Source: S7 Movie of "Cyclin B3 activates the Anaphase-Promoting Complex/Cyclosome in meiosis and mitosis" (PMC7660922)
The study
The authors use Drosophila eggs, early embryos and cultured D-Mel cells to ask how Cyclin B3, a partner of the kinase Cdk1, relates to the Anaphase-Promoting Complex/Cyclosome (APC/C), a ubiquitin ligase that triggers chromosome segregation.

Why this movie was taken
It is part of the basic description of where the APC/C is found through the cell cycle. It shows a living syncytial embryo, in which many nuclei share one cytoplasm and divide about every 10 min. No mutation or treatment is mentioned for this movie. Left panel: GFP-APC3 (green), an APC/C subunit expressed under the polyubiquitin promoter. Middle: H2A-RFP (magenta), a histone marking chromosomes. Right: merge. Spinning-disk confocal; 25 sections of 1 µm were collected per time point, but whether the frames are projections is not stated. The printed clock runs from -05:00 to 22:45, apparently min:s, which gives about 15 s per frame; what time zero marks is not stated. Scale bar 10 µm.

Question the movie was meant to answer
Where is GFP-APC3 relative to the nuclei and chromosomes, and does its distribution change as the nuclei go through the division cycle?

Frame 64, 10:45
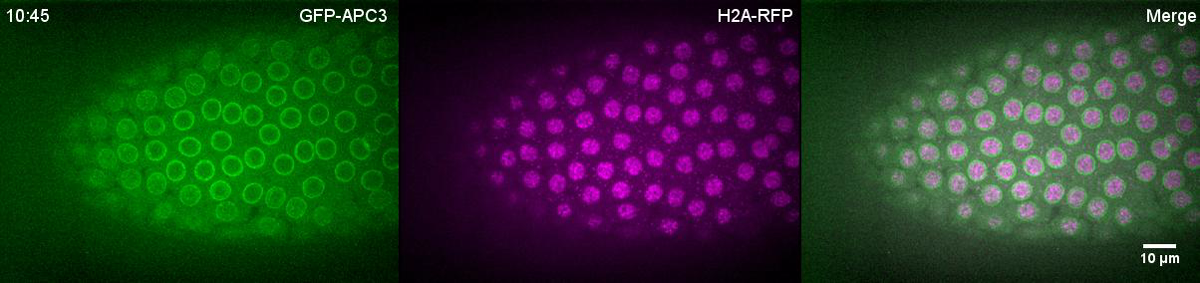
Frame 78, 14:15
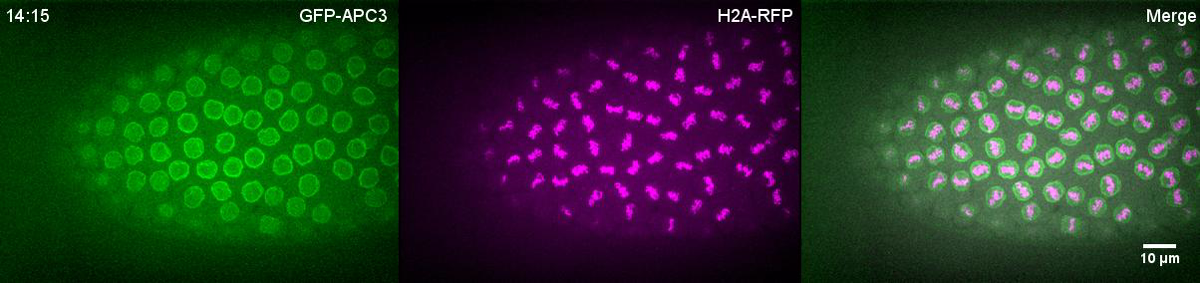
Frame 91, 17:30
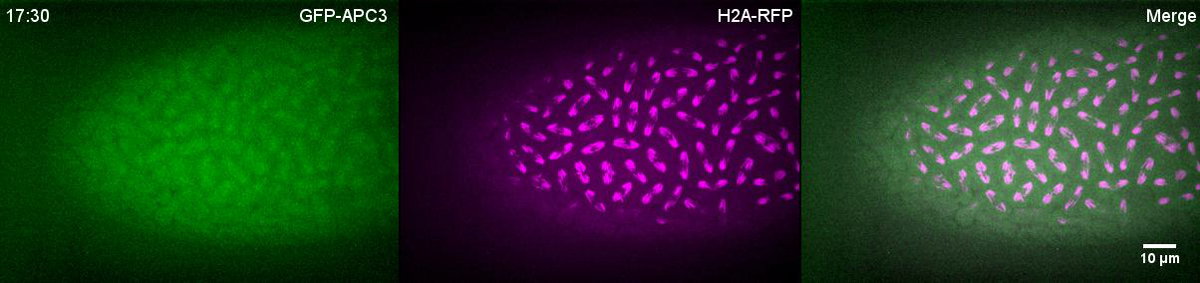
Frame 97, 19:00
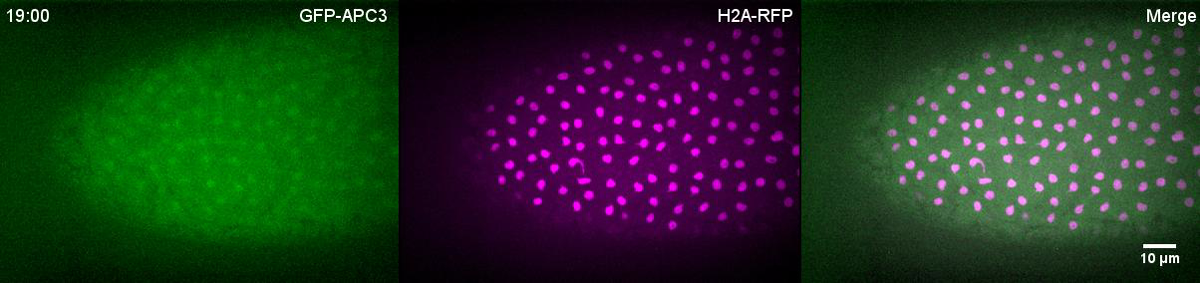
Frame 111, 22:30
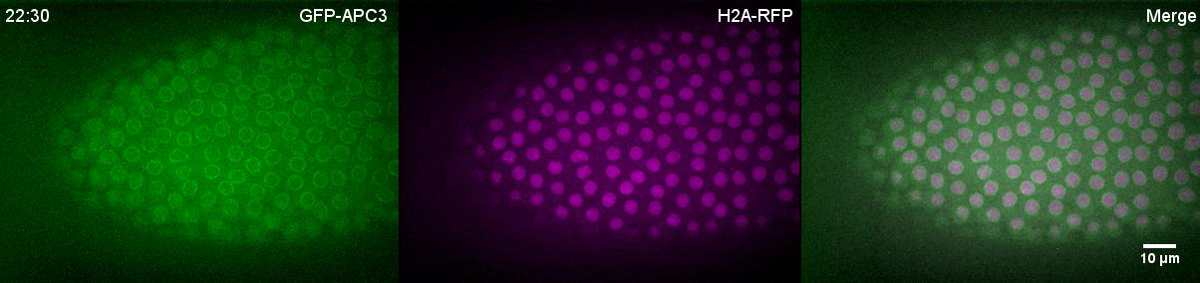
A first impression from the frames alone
APC3 leaves each rim on that nucleus's own schedule, about 1.5 min before its sisters part. Frames: rims are intact at 14:45, patchy at 15:15 with the strongest remaining in lagging central nuclei, and gone by 16:00. Nuclei that lose the rim late tend to separate late. Knowledge: Cdk1 phosphorylates APC/C subunits and nuclear pore proteins. Inference: in shared cytoplasm, release seems to be set locally, so rim loss may read out a mitotic activity threshold that precedes APC/C function or the loss of pore anchors. Correlation does not show that release activates the ligase.

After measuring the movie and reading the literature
APC3 ring loss roughly predicts when nuclei divide
In one of two divisions filmed in a single fly embryo, nuclei that lost the APC3 ring from their envelope later than their neighbours usually pulled their chromosomes apart later too (57 of 72 neighbour pairs), about 1.8 minutes after half the ring had gone, but the division before it did not show this.

In the second mitosis the APC3 ring disappears from nuclei in a wave, from the right side and edges toward the centre-left, and chromosomes separate in a similar order. In 50 measurable nuclei of 63, half the rim was gone 107-113 s before anaphase, and 80% was gone 66-85 s before. The nucleus losing its rim later separated later in 57 of 72 neighbour pairs, and in 21 of 23 where the difference was at least a frame.

The reader asked that the shared wave be removed. In mitosis 2 the link survives (residual r 0.56-0.65; 0.63 relative to neighbours; brightness makes no difference). Two conspicuous latecomers carry much of it; without them it is about 0.3-0.4, still above chance. In mitosis 1 the lag is the same, but the local link is absent: 9 of 21 pairs, neighbour-relative r 0.02. With 22 nuclei and rim timing tied to brightness (rho 0.72-0.84), this is a weak test, but it counts against a general rule.

What does rim loss mean? In mitosis 2, the moment GFP-APC3 floods a nucleus, about 2.2 min earlier, predicts rim loss (r 0.82) and predicts anaphase as well as rim loss does. One mitosis 1 nucleus lost its rim on time but divided about 15-35 s after its neighbours. These favour rim loss as one step on a schedule. Against a simple version, entry does not predict anaphase in mitosis 1 (rho -0.01), nor locally in mitosis 2 without the two latecomers (r 0.09), while rim loss keeps a small independent link (r 0.3). Some local variation therefore arises after entry. Whether it reflects Cdk1, pore anchors or APC/C activity is untested.

That late nucleus is, by tracking, mother of the two latecomers. Over 18 families the mother's lag correlates with her own daughters' (r 0.49-0.55) but not with nearby non-daughters'. Sisters, however, resemble each other no more than neighbours do. This is a lead from one embryo.

The source paper reports the rim, and Fig 3D brackets its loss between -180 and -75 s, but its plot averages ten nuclei and does not measure the rim. Matching metaphase and anaphase wavefronts are published; lamin B and Nup107 persist on a spindle envelope in male meiosis. What is left as new is a further marker on a known wave. Other movies cannot test it. Several embryos, tagged Nup107 and a colchicine arrest would.

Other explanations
1. Rim loss reads a local activity threshold close to APC/C activation (the reader's inference): about 0.15. For: rim loss keeps r about 0.3 with anaphase after space and entry are held, with or without the two latecomers. Against: 9 of 21 pairs in mitosis 1, and 1 nucleus with on-time rim loss and late anaphase.

2. Only a shared wave: about 0.15. For: mitosis 1 shows no local link, and the mitosis 2 residual halves when two nuclei are dropped. Against: 57 of 72 neighbour pairs; residuals survive surfaces and local swapping.

3. Focal depth or brightness sets apparent rim time: about 0.1 as the main cause. For: rho(T, amplitude) 0.44, and 0.72-0.84 in mitosis 1. Against: the mitosis 2 link with the other channel survives amplitude and brightness covariates. No z-stack is available to settle it.

4. Release from an intact envelope against envelope or pore break-up: cannot be separated here.

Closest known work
Nearest opened: PMC3813724. Metaphase and anaphase onsets in fly embryos follow identical wavefronts, "two markers of the same process". Same: ordered events at fixed spacing in a wave. Left as new: APC3 rim loss as a further marker, with neighbour-level order in one mitosis.

PMC7660922 (opened): same movie; reports the rim; Fig 3D brackets its loss; no per-nucleus timing.

PMC5004606 (opened): male meiosis; Lam and Nup107 persist on the spindle envelope, and it cites Katsani 2008 for semi-closed mitosis in syncytial embryos. Relevant to an anchor; not APC/C.

PMC10355831 (abstract only): stepwise pore disassembly by PLK-1 in worms.

PMC9259616 (abstract only): local density and cycle length in cricket.

The paper's ref 46 (GFP-APC3 lines) was not identified or read; it may already describe rim dynamics.

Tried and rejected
"Order fully fixed at mitotic entry", my earlier reading, is narrowed: it fails in mitosis 1 (entry-anaphase rho -0.01) and, locally, without two nuclei in mitosis 2. Wave only: not favoured in mitosis 2, not excluded in mitosis 1. Focal depth: not the sole cause in mitosis 2; may bias mitosis 1. Strict inheritance by lineage: mixed, since the mother-daughter test is positive and the sister test negative. Mother's rim loss against daughters' rim loss (r 0.43, p 0.07) and anaphase (r 0.31, p 0.21) was not significant. Nine searches found no paper on APC3 rim-loss timing.

